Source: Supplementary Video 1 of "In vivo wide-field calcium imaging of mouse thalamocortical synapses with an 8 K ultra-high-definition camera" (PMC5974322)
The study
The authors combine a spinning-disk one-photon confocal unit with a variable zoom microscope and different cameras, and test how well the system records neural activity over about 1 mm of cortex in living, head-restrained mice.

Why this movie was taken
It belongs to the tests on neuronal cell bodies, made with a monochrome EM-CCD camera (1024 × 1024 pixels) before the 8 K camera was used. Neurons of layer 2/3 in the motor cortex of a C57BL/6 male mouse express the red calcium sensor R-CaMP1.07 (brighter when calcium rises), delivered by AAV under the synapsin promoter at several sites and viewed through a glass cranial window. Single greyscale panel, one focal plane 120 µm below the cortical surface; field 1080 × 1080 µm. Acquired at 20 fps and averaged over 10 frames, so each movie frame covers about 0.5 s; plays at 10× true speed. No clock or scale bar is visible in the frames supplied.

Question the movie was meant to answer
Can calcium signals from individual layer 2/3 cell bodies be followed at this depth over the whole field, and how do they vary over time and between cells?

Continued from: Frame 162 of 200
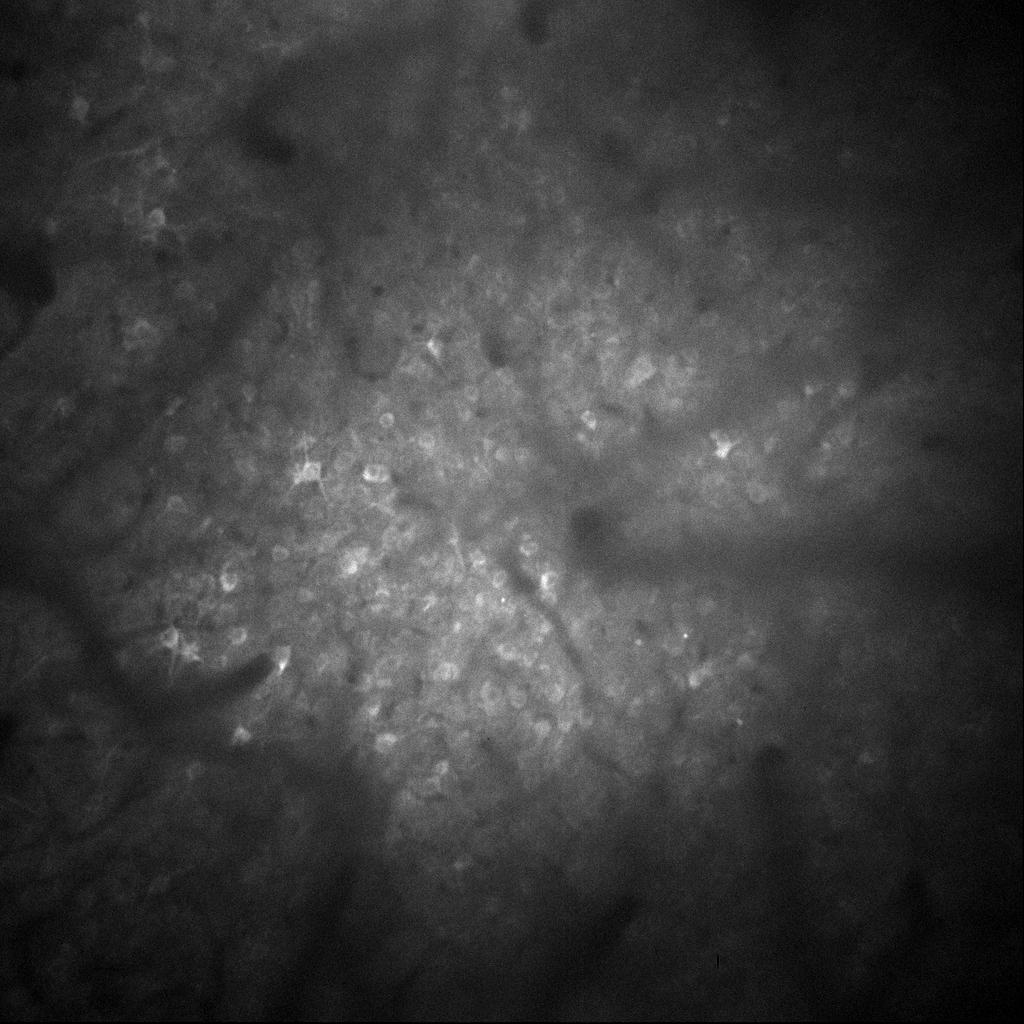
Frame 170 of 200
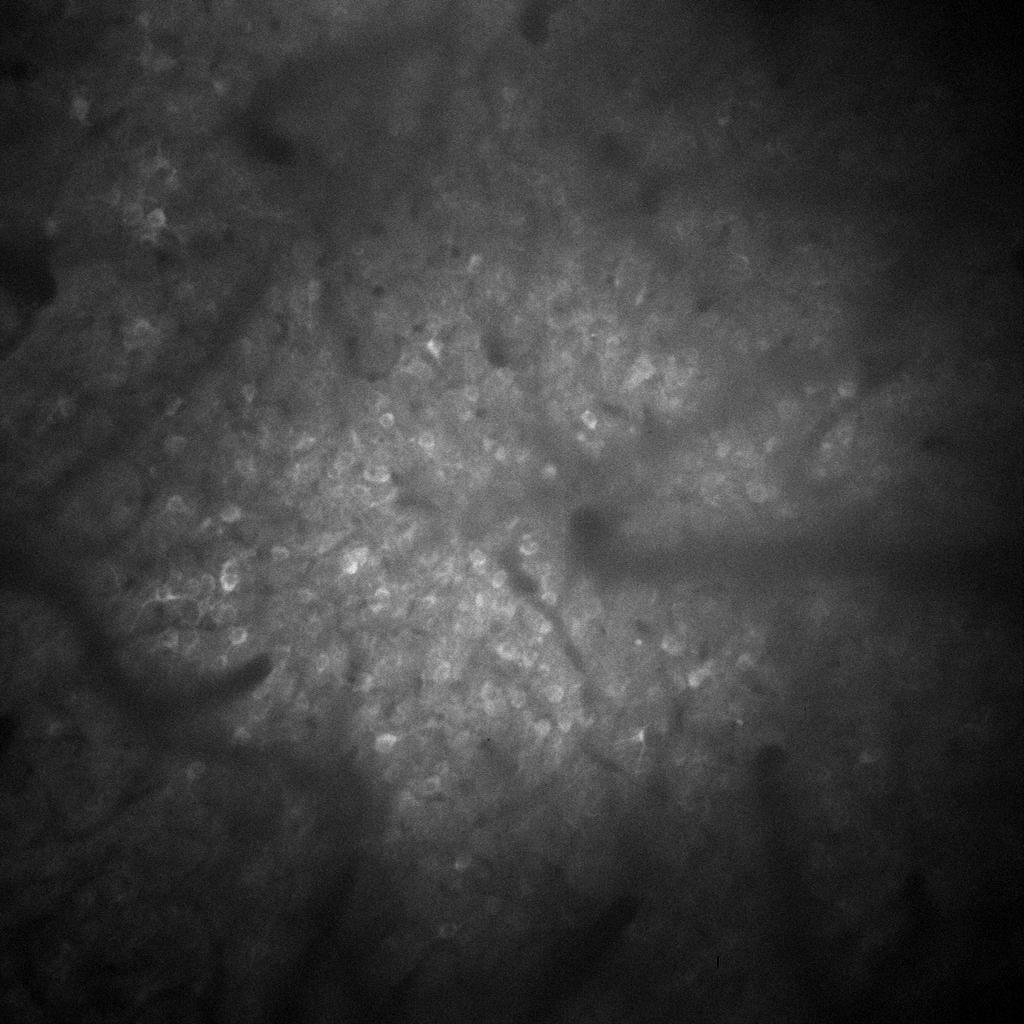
The near-coordinated episode widens for another 1 s, then ends as its cells clear and firing passes to a few others. The newest recruits tend to lie nearer the upper margin than the first ones did, a weak order that most cells, scattered at onset, do not follow. The star-shaped soma loses its processes and most of its signal by 1.5 s. The angular side-patch cell, the soma at the curved vessel's tip and the one beside the slender vessel also dim by about then, suggesting that whatever drove them was brief.

At the upper margin of the patch, a soma lights with a long process at 0.5 s, and a second, roughly 180 µm away, follows by 1.5 s. In both, the process fades before the soma, again fitting faster clearance in thin dendrites. A ring-shaped neuron above the curved vessel surges at 1 s, peaks at 1.5 s and falls to about a fifth of that by the end, as expected after one burst. A branched process, probably a dendrite, appears briefly around 2 s. The number of active sites drops by two-thirds.

In the last 0.5 s, a soma with a thin process emerges near the curved vessel, while a small soma with a process brightens over 400 µm away. Two such signals are too few to call another episode.

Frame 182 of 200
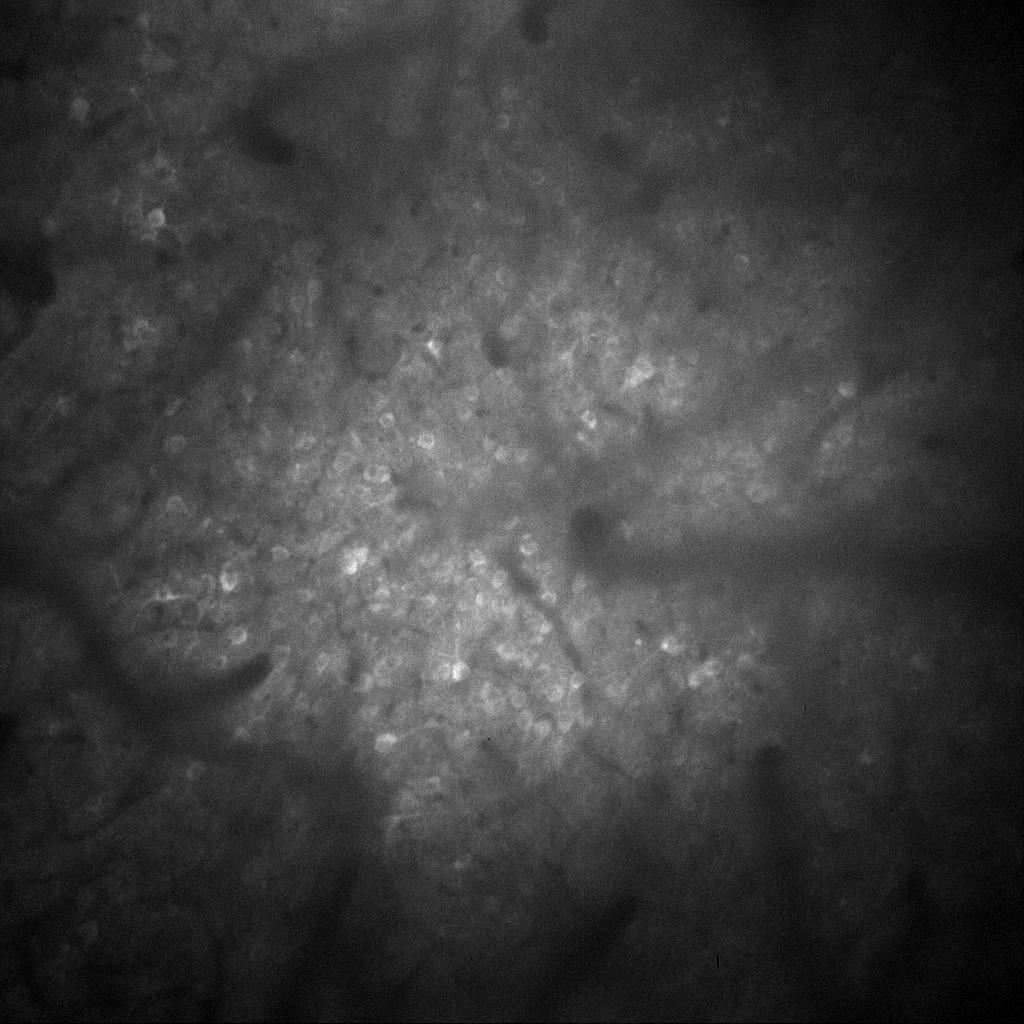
Firing stays scattered over these 6 s, with a partial overlap of distant cells midway and a possible new cluster at the end. The small soma with a process loses about half its signal within 1 s, as a soma near the oblique lateral vessel flares; that cell is down to half by 3 s, as expected after a brief burst. At 2 s, somata in the upper cluster, the side patch, the dim lower-lateral tissue and beyond the slender vessel are bright together, up to about 700 µm apart. Weak shared input could link them, but so few cells may coincide by chance. The upper-cluster flare loses about half its signal within about 1 s, just as a neuron beside a small vessel rises, whereas the cell beyond the slender vessel fades more slowly.

At about 5 s, a lower-cluster soma loads with calcium along with an ascending process, probably a dendrite carrying back-propagating spikes, and it peaks near 5.5 s. At 6 s a triangular soma in the upper cluster and another beyond the slender vessel begin to brighten, and the number of active sites steps up. The next frames must show whether recruitment widens.

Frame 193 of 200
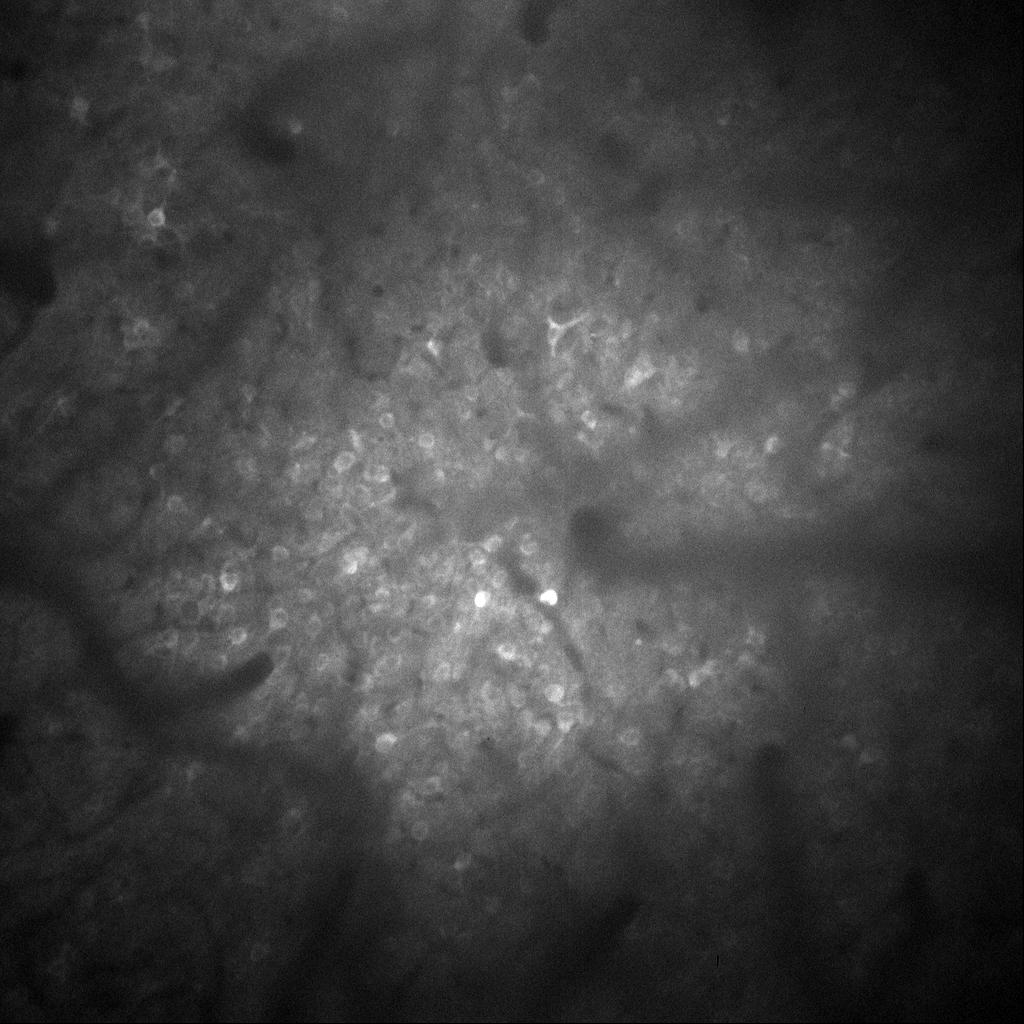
The cluster of activity does widen: over the first 2 s a scattered set of neurons loads with calcium, so this is another near-coordinated episode, about 11.5 s after the last. At 0.5 s the triangular upper-cluster soma peaks, a teardrop-shaped neighbour brightens, and a soma with a descending process low in the cluster and one beyond the slender vessel light with them. By 1.5 s a solid-looking soma in the lower cluster, another with a descending process and an adjoining pair in the upper cluster join, and by 2 s a soma below the patch. About 40 sites rise across most of a millimetre in no spatial order, so shared input is likelier than local spread. The lower-cluster soma that fired first still keeps most of its signal at 1 s, although its ascending process fades sooner.

These cells then clear over about 3 s, the solid soma regaining its ring, as a nearby soma and another in the side patch rise by 3.5 s.

At about 4.5 s, a forked process, probably dendritic, lights in the upper cluster and stays visible. Two somata flanking the slender vessel, roughly 70 µm apart, then become strongly loaded: one is already bright while the other rises only slightly, then surges at 5 s. That lag suggests separate bursts, though shared input with different recruitment thresholds remains possible.

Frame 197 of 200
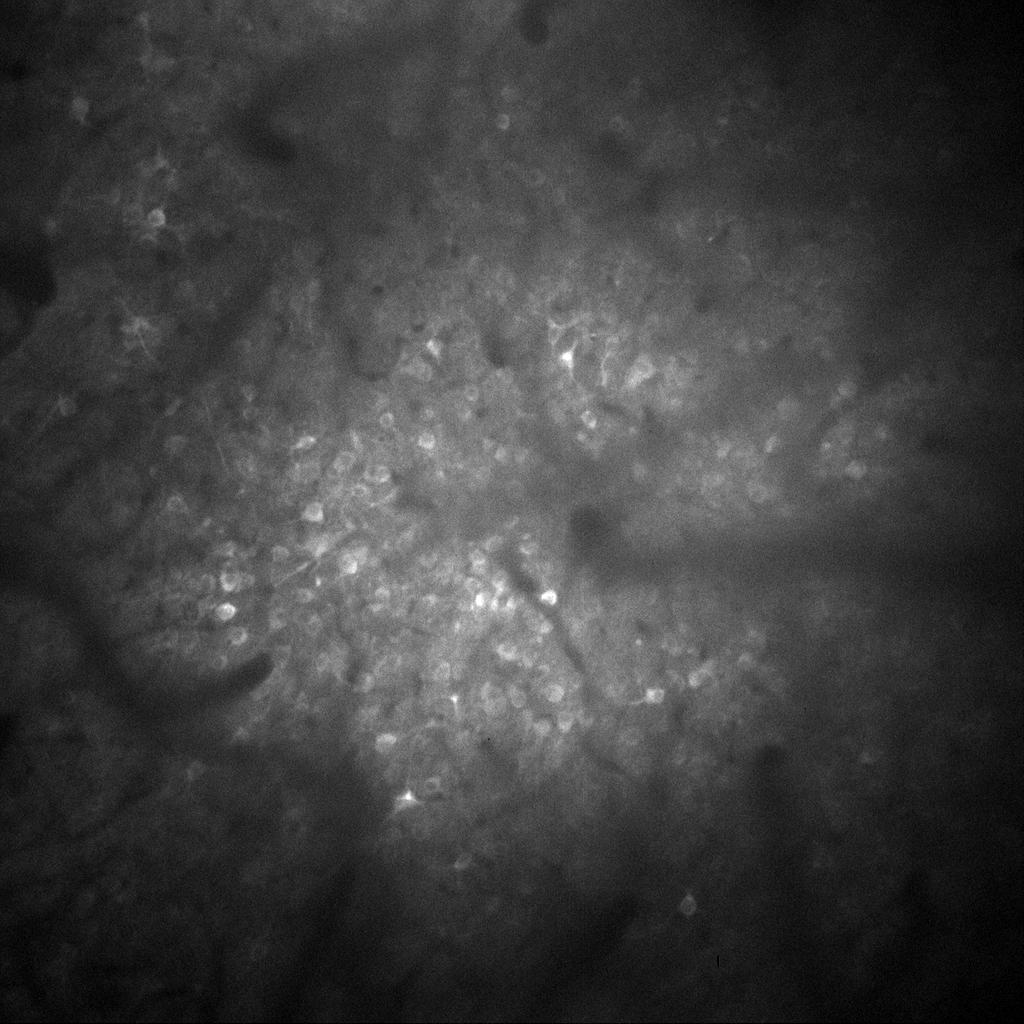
The network recruits a still wider set of neurons over these 2 s, a second near-coordinated episode only about 4.5 s after the last peak and before activity had died down. At 0.5 s a ring-shaped soma in the cluster flares, with a lateral neuron and its processes and a soma just below the forked process. By 1 s that soma is strongly loaded with calcium, together with an elongated soma and one beyond the slender vessel, both with processes. A triangular small soma emerges too, then a soma near the curved vessel, and finally a star-shaped one at the lower edge of the patch. The recruits span about 800 µm or more. Their staggered onsets follow no front, so shared input reaching cells of differing excitability is likelier than local spread.

The forked process was bright before the soma beneath it and fades while that soma stays loaded. The same soma fired about 5 s earlier, lighting its own upward and downward processes but not the fork, so the fork probably belongs to another neuron. The pair flanking the slender vessel meanwhile clears calcium: one dims and the other regains a dim centre.

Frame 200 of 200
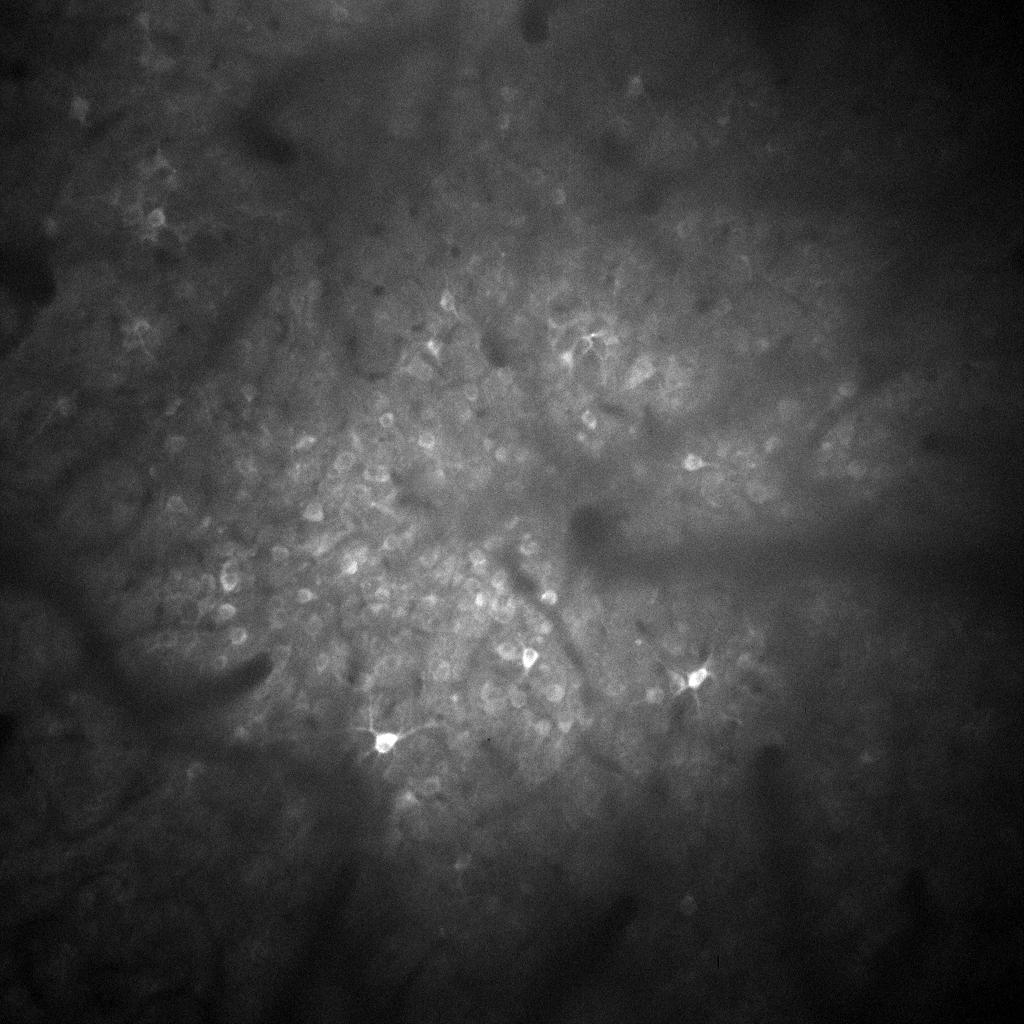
The near-coordinated episode continues as a relay rather than simply ending: the first recruits clear their calcium over 1.5 s while another scattered set fires. The star-shaped soma at the lower edge, the small triangular one and the soma below the forked process all dim. By 1 s, a side-patch soma and a neuron beyond the slender vessel are rising.

In the last 0.5 s that neuron surges and lights several dendrites, as does an already visible soma at the lower cluster edge, over 300 µm away. A ring-shaped soma beside the slender vessel also brightens abruptly, and a short branched process emerges in the upper cluster, one that lit near the start of the movie without the soma beside it. With no front crossing between them, a second pulse of shared input or differing thresholds could explain the delay. Back-propagating spikes probably load the dendrites of the two strongly active somata.

The movie ends before these cells recover. Across it, individual somata can be followed at this depth, and activity alternates between quiet stretches with few active cells and busier spells built from loosely coordinated recruitments, whose cause remains unknown.

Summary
Firing admits calcium into layer 2/3 neurons, and R-CaMP1.07 brightens until pumps and buffers clear it. Over about 100 s, activity swung between quiet stretches, when 10 to 30 sites were above baseline, and busier spells with 40 to 65. Single loads lasted from about a second to several seconds. The sensor's single-spike signal in layer 2/3 decays in about 0.3 s (PMC5480891), so the longer loads probably reflect continued spiking or a large calcium load. Processes, probably dendrites, often brightened with their somata and usually faded first.

Cells hundreds of micrometres apart were recruited within about 1–3 s in several episodes: near 2–3 s, 12 s, 24 s, 42.5 s after a build-up, 56.5 s, 80.5 s, 92 s, and from about 96 s to the end. Those near 2–3, 12, 42.5, 80.5 and 96 s are the most secure against chance timing; those near 24, 56.5 and 92 s are weaker. After 42.5 s activity stayed raised apart from a dip near 53 s, until it collapsed at about 67 s into the quietest stretch, roughly 70–75 s. No front crossed the tissue, although at 80.5 s later recruits lay somewhat nearer the upper margin, so shared input is likelier than local spread. Its source was not shown. The haze rose and fell with the number of active cells, as neuropil does in other cortical recordings (PMC5519560), but small changes in illumination cannot be excluded. Two neurons with bright dendrites were still strongly loaded at the last frame.

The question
Individual layer 2/3 somata can be followed at this depth, but the movie answers the question only partly for the whole field. In the central patch the tissue stays in register throughout, rings with dim centres remain identifiable across frames 1, 49, 102, 162 and 200, and single cells brighten and recover between them. Timing and duration vary widely: frames 5–7, 86 and 162 catch near-coordinated firing, frames 140–150 a quiet network, and frames 8–19 different decays. The evidence weakens at the dim margins, beneath vessels and in crowded clusters, where neuropil, out-of-focus cells and touching neighbours blur somata. Display saturation, 0.5 s averaging and uneven expression prevent spike counts or fair comparisons of calcium level between cells.

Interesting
1. Distant neurons joined in irregular episodes about 4–24 s apart, some strung into a busy spell that lasted over 20 s. These could mark changes in arousal or movement, which coordinate large cortical populations in awake mice (PMC11136495), or in thalamic drive. I am fairly confident of the grouping but not of the cause. Recording pupil and movement, and silencing thalamic input, would test it.

2. Some neurons returned in several episodes: a star-shaped cell near 12 and 80.5 s, a soma beside the curved vessel near 24, 42.5, 80.5 and 92 s, and the soma at the lower cluster edge near 2, 42.5 and 99.5 s. Yet the number of repeat participants was no greater than expected if each episode drew its cells at random, so a fixed core ensemble is not shown. Longer recordings, with cell-type labelling to separate pyramidal cells from interneurons, could find one if it exists.

3. Processes in the upper cluster lit without the nearest soma. One fork lit before the soma beneath it (frames 191–194), and that soma had fired earlier (frame 183) with its own processes while the fork stayed dark; a second branched process lit at frames 6, 92 and 200. These probably belong to other neurons, perhaps outside the plane; local dendritic calcium is possible but less supported. Fast volumetric imaging of sparsely labelled cells, with somatic recording, could trace the connection and order.

